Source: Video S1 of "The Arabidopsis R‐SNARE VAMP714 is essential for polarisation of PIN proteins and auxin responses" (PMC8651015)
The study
The authors use mutants, overexpressing and dominant-negative plants, and fluorescent fusion proteins to ask what VAMP714 does in Arabidopsis thaliana. VAMP714 is an R-SNARE, a member of a protein family that mediates fusion between vesicles and target membranes. They also study auxin transport and the PIN auxin efflux carriers.

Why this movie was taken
It is part of the basic description of where VAMP714 is found in cells. It is a live confocal recording of a stably transformed Arabidopsis plant, in one panel and one colour. Red is the tagged VAMP714, most likely VAMP714:mCherry driven by its own promoter: a figure legend for a still from this video says mCherry, while the main text says GFP. The plant background, organ and cell type are not stated for the movie. No drug treatment is mentioned. 30 frames; the frame interval is not given and no clock is printed. Scale bar 20 µm.

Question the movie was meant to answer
Where in the cells is the VAMP714 signal, and does its distribution change over time, and if so how?

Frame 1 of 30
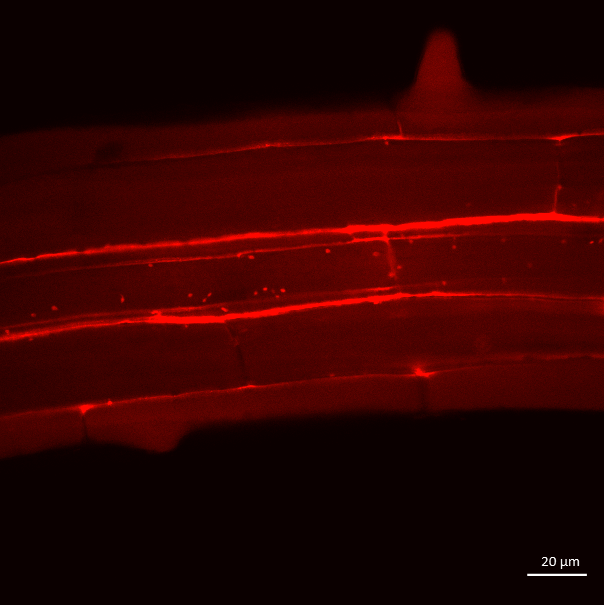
These look like elongated, highly vacuolated cells of a differentiating root, since two outer cells bulge outward, one in a tapered projection, as root-hair cells do. In such cells the central vacuole presses the cytoplasm into a thin layer against the plasma membrane, and Golgi stacks, trans-Golgi network (TGN) and endosomes travel through it, typically on actin and myosin. An R-SNARE sits on a vesicle or organelle and pairs with Q-SNAREs on the target membrane to drive fusion, so where VAMP714 resides, and whether its carriers move, suggests which trafficking step it serves. PIN carriers depend on such delivery.

At the start, VAMP714 is in two main pools. It lines the long sides of the cells and some end walls, consistent with plasma membrane, although the thin cortical cytoplasm cannot be separated from it here. The thickest edges saturate the detector, so their true amount cannot be read. VAMP714 also marks discrete bodies roughly 1–2 µm across, scattered and clustered in the middle cell file, probably Golgi, TGN or endosomes; without a second marker they cannot be told apart. The weaker diffuse signal filling the cells, strongest in the root-hair projection but also high in the middle file, may be mCherry cleaved in the vacuole, where it resists degradation, or autofluorescence. Several outer end walls are dark, so labelling is uneven. Movement cannot yet be judged.

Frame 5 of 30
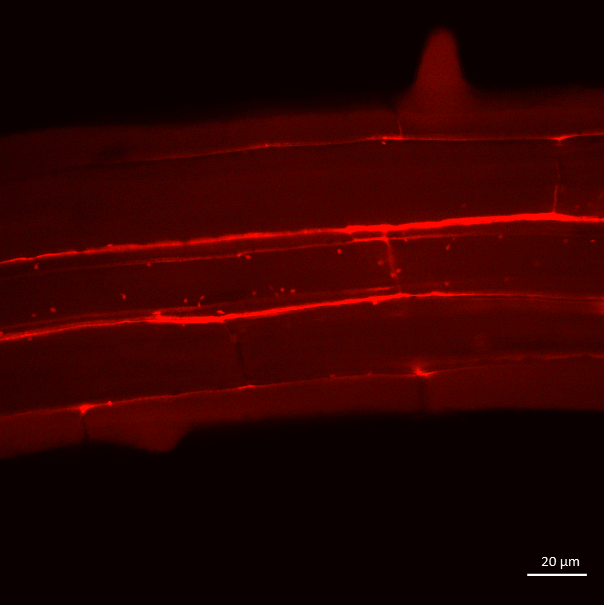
The VAMP714-bearing organelles are mobile, but they move individually rather than with one shared stream. In the middle cell, one body below the upper side stays nearly still over the first frames, then travels about 4 µm toward the end wall. Two bodies in the cluster near the lower side shift about 6 and 3.5 µm the same way, then stall, while a close neighbour barely moves and fades, probably by leaving the optical section. Others farther along the cell shift slightly in the opposite direction or stay against the cell edge.

This uneven, stop-and-go behaviour argues against sample drift or uniform bulk flow. It fits organelles intermittently pulled by myosin along actin in the thin cortical cytoplasm; myosin XI-K, for example, can be recruited to Golgi stacks (PMC8514473), although small wandering steps could be passive. VAMP714 along the cell edges keeps its pattern, and no body is seen merging with it, so delivery to the plasma membrane remains an inference. Edges and diffuse signal are both already dimming, the diffuse signal by 14% in the upper file but only 3% beyond its end wall, so bleaching limits any reading of amounts. Without a frame interval, speeds cannot be calculated.

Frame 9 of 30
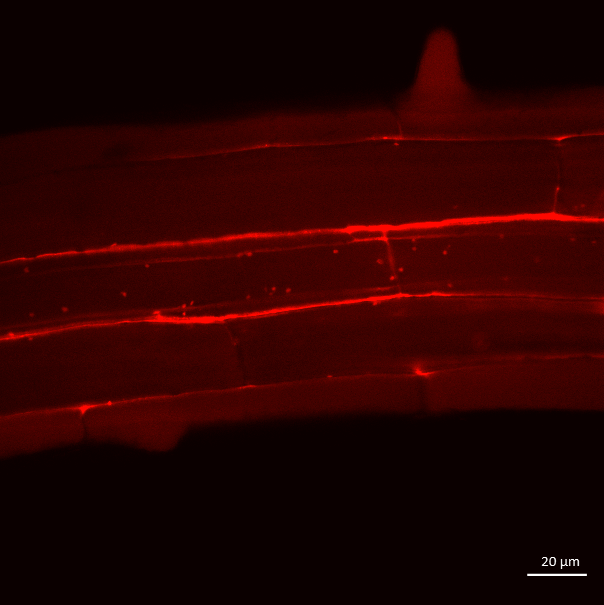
The VAMP714 organelles keep redistributing in both directions within the same cell. Near the lower side of the middle cell, two bodies in the loose cluster barely move at first, then back away from the end wall by about 3 and 1.5 µm, opposite to the direction the cluster took before it stalled. Farther along this cell, one body advances about 4 µm toward that wall, another moves roughly 3 µm away, and a third hardly moves. In the neighbouring file, a body pauses, then jumps about 3 µm in one step.

Plant myosin XI walks toward one end of an actin filament, so reversals suggest transfer to an oppositely oriented filament, movement of the filament itself, or passive recoil. One body beside the lower edge vanishes within a frame; leaving the optical section explains this as well as fusion does. VAMP714 along the cell edges keeps its layout while the organelles shuffle, but the edges that do not saturate are losing brightness along with the diffuse signal. The edge pool is therefore stable in position; whether its amount is stable cannot be read through the bleaching.

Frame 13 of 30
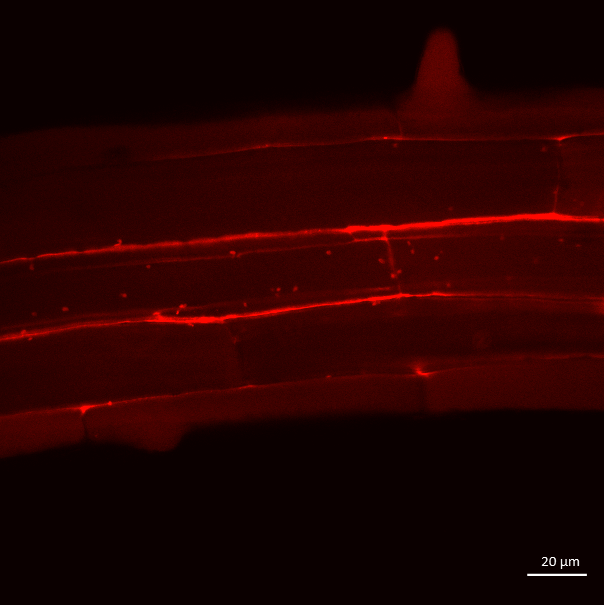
The VAMP714 organelles continue their stop-and-go movement, and neighbours still choose different directions. Near the lower side of the middle cell, the pair that had backed away now returns toward the end wall, but not in step: one body makes most of its 2.5 µm in a single early jump and then creeps, while the other gains its 1.5 µm mainly in the last frames. Another body in the same cell retreats about 2 µm and stalls, and across the end wall a body steps roughly 3 µm toward that wall and stops. Such repeated reversals over short distances suggest brief myosin engagement alternating with tethering or idling, though actin was not imaged.

Some bodies also meet. Under the upper side, a bright body jumps several micrometres, overlaps a fixed bright spot on the cell edge for about two frames, then emerges beyond it by about 2 µm, with the spot still in place. This looks like passing contact; a transient exchange could not be seen with one label. Two others converge to about 2.5 µm but seem to lie on opposite sides of the end wall.

The edge pool keeps its pattern as organelles move beside it, while its brightness declines with the rest of the field.

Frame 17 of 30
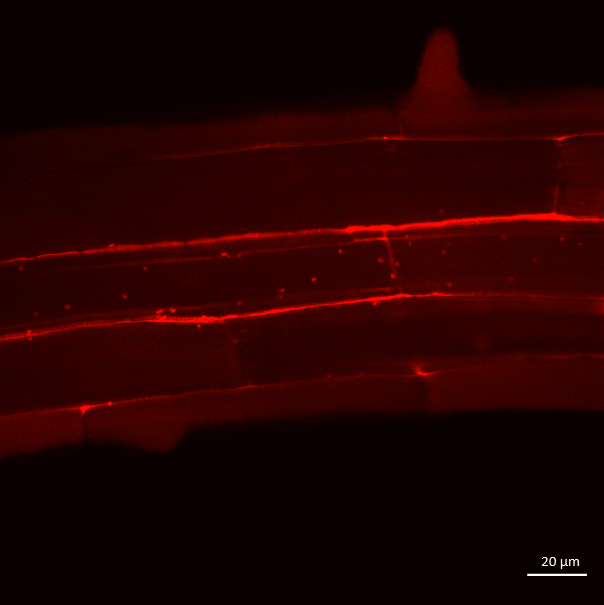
The VAMP714 organelles separate after some encounters, but one bright body keeps a partner. The body that had passed the spot under the upper side moves another 3 µm from it and halts, and a fainter body now sits about 2 µm behind it, holding that spacing for several frames. In other plant cells a Golgi stack and its TGN can keep such company, so the pair could be two linked compartments, though chance neighbours are not excluded. Of the two bodies that had converged beside the end wall, one stays put and the other slides roughly 3 µm along the wall.

In the middle cell, a body near a small cluster heads toward the end wall, covers about 7 µm, mostly by a fast early run, then nearly stops while the cluster hardly moves. Another body backs up nearly 3 µm, then advances past its starting point. Such direct runs with abrupt halts favour myosin-driven transport along actin over diffusion, though streaming of nearby cytoplasm could also carry them.

VAMP714 along the cell edges keeps its pattern despite this traffic. A fixed pattern could still hide balanced delivery and retrieval, because this label does not distinguish newly arrived protein from old and the whole field is dimming.

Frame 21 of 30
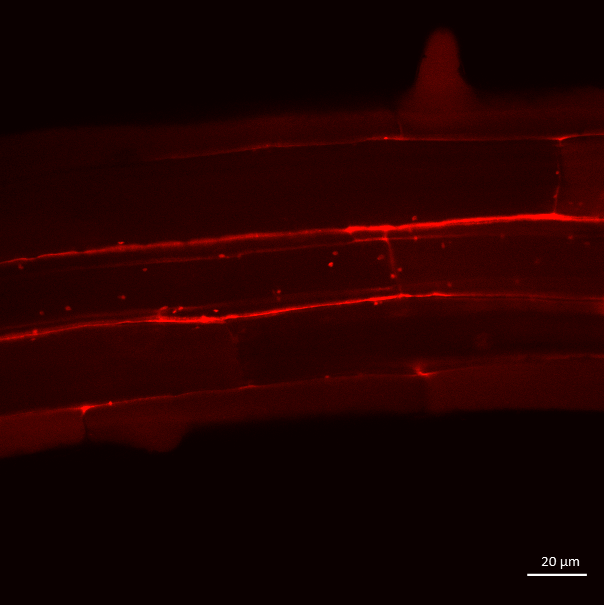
The VAMP714 organelles are still making runs separated by pauses, and opposite directions coexist within one cell. In the middle cell, the body that had nearly stopped resumes and covers another 7–8 µm in uneven steps, closing to about 4 µm from a neighbour that is drifting slowly the other way. Nearer the lower edge, a body waits for two frames, then runs 8–9 µm the opposite way, away from the end wall. Repeated restarts fit myosin re-engaging actin, and opposite runs suggest separate tracks or cytoplasmic strands; actin is still not visible here.

In the file above, a body keeps one direction throughout, travelling about 9 µm along the cell edge without visibly joining it. Passing close to the membrane is therefore not evidence of fusion.

A second body, probably the same one throughout, travels along the far end wall of that file. It moves about 7 µm along the wall to reach the wall's brighter stretch, then turns and comes back about 5 µm by the last frame. Cytoplasm beside an end wall thus carries organelle traffic in both directions, and a punctum on the wall need not be newly delivered membrane.

The long edges keep their VAMP714 layout while dimming. The diffuse signal in the upper file has fallen far below that of the cell beyond its end wall, which is nearly unchanged.

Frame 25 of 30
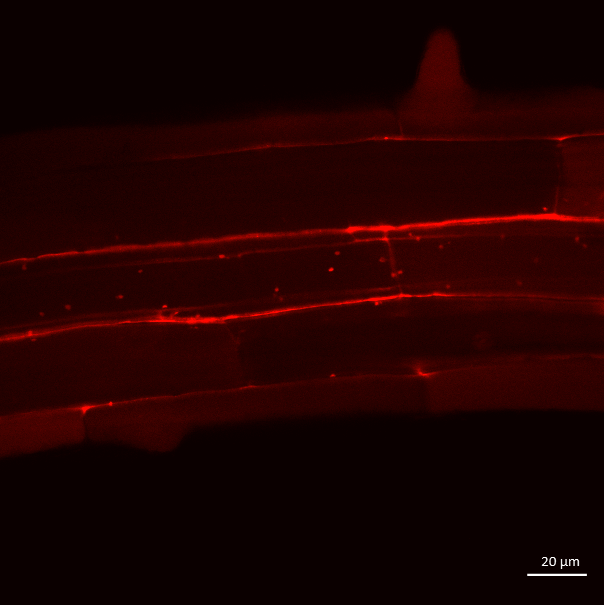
Most VAMP714 organelles are in a slow phase, with a few still travelling. In the middle cell many shift less than 2 µm. The body that had run along the lower side keeps going away from the end wall for another 6 µm, in shorter steps than before, settling onto the thick edge until only a bump remains. The recent close pair separates from about 4 to 6 µm, mostly late, so that approach did not lead to merging either. Such mixed activity suggests motor engagement or tethering is controlled organelle by organelle.

In the file above, a body slides about 6 µm along the thick edge, drawing closer until it can no longer be distinguished from it. Delivery to the plasma membrane is possible, but overlap with the bright edge or leaving the optical section would look the same, and the edge does not visibly brighten.

At the far end wall of that file, the travelling body continues about 7 µm toward the outer corner, then apparently reverses and covers about 10 µm back along the wall. By the last frame the wall has lost its distinct puncta and one body lies about 4 µm away from it. This supports passing organelles, not lasting membrane delivery, as the source of the wall puncta.

The long-edge pool keeps its pattern but continues to dim.

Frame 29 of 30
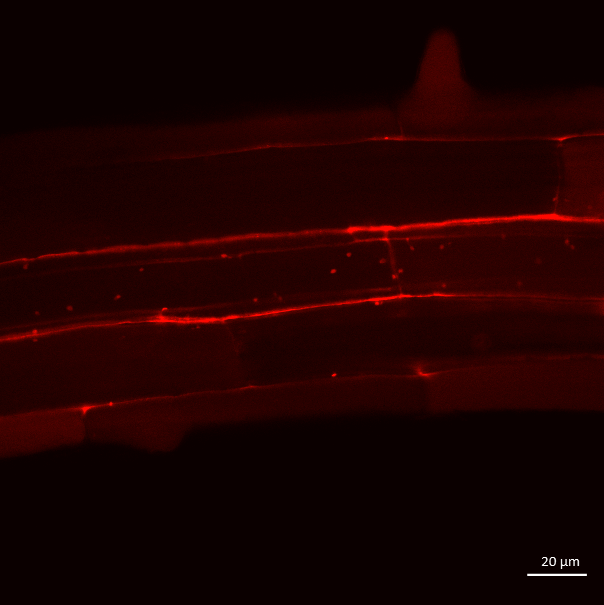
The VAMP714 organelles keep alternating between waiting and short runs to the end of the recording. In the middle cell, one body jumps nearly 4 µm toward the end wall in a single step, then holds still. A body near the lower side barely moves for two frames, then apparently shifts several micrometres the opposite way. The crowd beside the lower edge thins late, by leaving the optical section or blending with the edge.

In the file above, one body appears along the thick edge, slides about 4–5 µm away from the far end wall, dims and vanishes. Another backs off briefly, then reaches that wall and stays as a punctum for the last two frames. This could be tethering or docking, but no fusion is resolved; earlier puncta on this wall moved on.

The long-edge VAMP714 pool keeps its position but not its brightness: thin edges that never saturated are down by roughly half since the start, while most bodies still stand out well against their surroundings. Bleaching of the edge label explains this more simply than transfer to organelles. The organelles thus redistribute without a visible net shift between pools, compatible with membrane trafficking, though exchange with the plasma membrane remains undemonstrated.

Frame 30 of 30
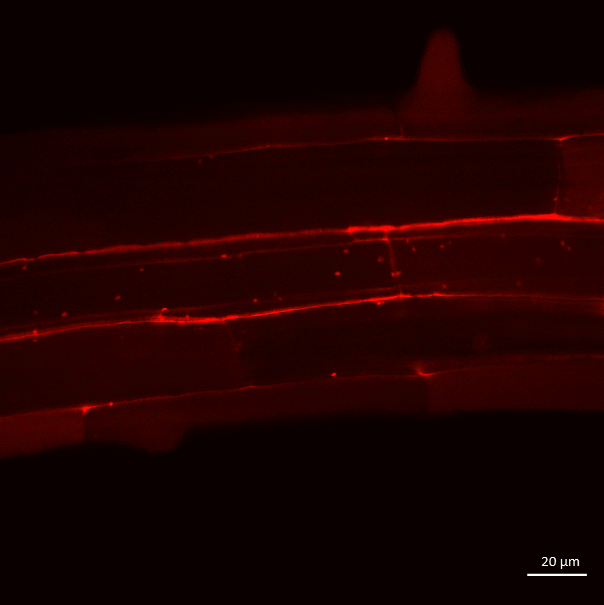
Over this single final step, the VAMP714 organelles mostly make small, independent shifts, with no change of behaviour at the end. In the middle cell, two neighbours move about 1.5 µm in roughly opposite directions, while a body farther along shifts about 3 µm toward the lower edge and others stay put. Across the end wall, two adjacent bodies shift about 1 µm together, so some neighbours may share a track or a patch of moving cytoplasm.

The two bodies beside the end wall close from nearly 3 to about 1.5 µm, but if they lie in different cells, as they seem to, the wall rules out fusion between them. Two faint bodies appear under the upper edge of the file above, probably entering the optical section rather than forming there.

The punctum at that file's far end wall persists, compatible with tethering, but one more frame cannot show docking. The edge pool remains steady, leaving turnover unresolved.

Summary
These elongated cells, probably differentiating root cells with root-hair bulges, carry VAMP714 in two main pools: along the cell edges and on discrete bodies, probably Golgi, TGN or endosomes. The edge signal fits plasma membrane, thin cortical cytoplasm or both. From frame 1 the bodies lie scattered and clustered in the middle cell. They then redistribute one by one: two bodies of a loose cluster move toward the end wall by frame 5, reverse partly by frame 9 and return by frame 13. By frame 17 one body has run about 7 µm and stopped; by frame 21 it has restarted, while another runs 8–9 µm the opposite way. In frames 17–24 a body apparently travels back and forth along an end wall. Motion is mostly slow by frame 25, with short runs continuing to frame 30.

In other plant cells, myosin XI moves such organelles along actin (PMC13680970), and this motion fits that, though neither was imaged. The edge pool keeps its pattern, but edges and diffuse signal both dim throughout, probably by bleaching. No fusion is resolved.

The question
The movie answers the question partly. VAMP714 is on mobile intracellular bodies and along cell edges, with weaker diffuse signal inside cells (frame 1). Its distribution changes locally: bodies run, stall, reverse and usually separate after close approaches (frames 5–30), without a visible net shift between bodies and edges. One bright body and a fainter companion about 2 µm away stay together from frame 14 to 30. The edges keep their layout but not their brightness: thin edges lose about half by frame 30, and the thickest saturate at the start, so constant amount is not established. The movie cannot identify the organelles, separate plasma membrane from cytoplasm, or show delivery: a body blending with an edge (frames 21–25) may simply overlap it, and puncta on an end wall came and went with passing bodies. Without a frame interval, speeds are unknown.

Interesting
First, diffuse signal fades cell by cell. From frame 1 to 30 the upper file loses about 70%, but the cell beyond its end wall only about 10%; each cell fades fairly evenly along its length, with a step at the wall. The two cells that fade least show only about 15–30 µm of their length, and several others fade slightly less toward the edge of the field. This suggests a soluble fluorophore, probably in the vacuole, replenished from unscanned parts of the cell; in root vacuoles a luminal dye can recover within seconds of bleaching (PMC11635288). Different fluorophores or autofluorescence remain possible. The difference is clear, the cause probable at best. Test with untagged plants, a vacuole marker, and bleaching of one part of a fully imaged cell.

Second, VAMP714 signal stays concentrated at several outer-cell corners, where end walls meet long walls (frames 1–30). This could be a specialised membrane domain, but cytoplasm pooled in corners is at least as likely. The pattern is clear, the meaning uncertain. Test with plasma membrane and free cytosolic markers, z-stacks and plasmolysis.

Third, a small body beside one outer corner stays almost fixed from frame 1 to 30 while others travel, and it hardly dims, although near-saturation may hide some loss. It could be tethered, perhaps at an ER or membrane contact, or be a fixed wall feature. Confidence is good for immobility, low for mechanism. Test with Golgi, TGN, ER and actin markers, latrunculin B and untagged plants.

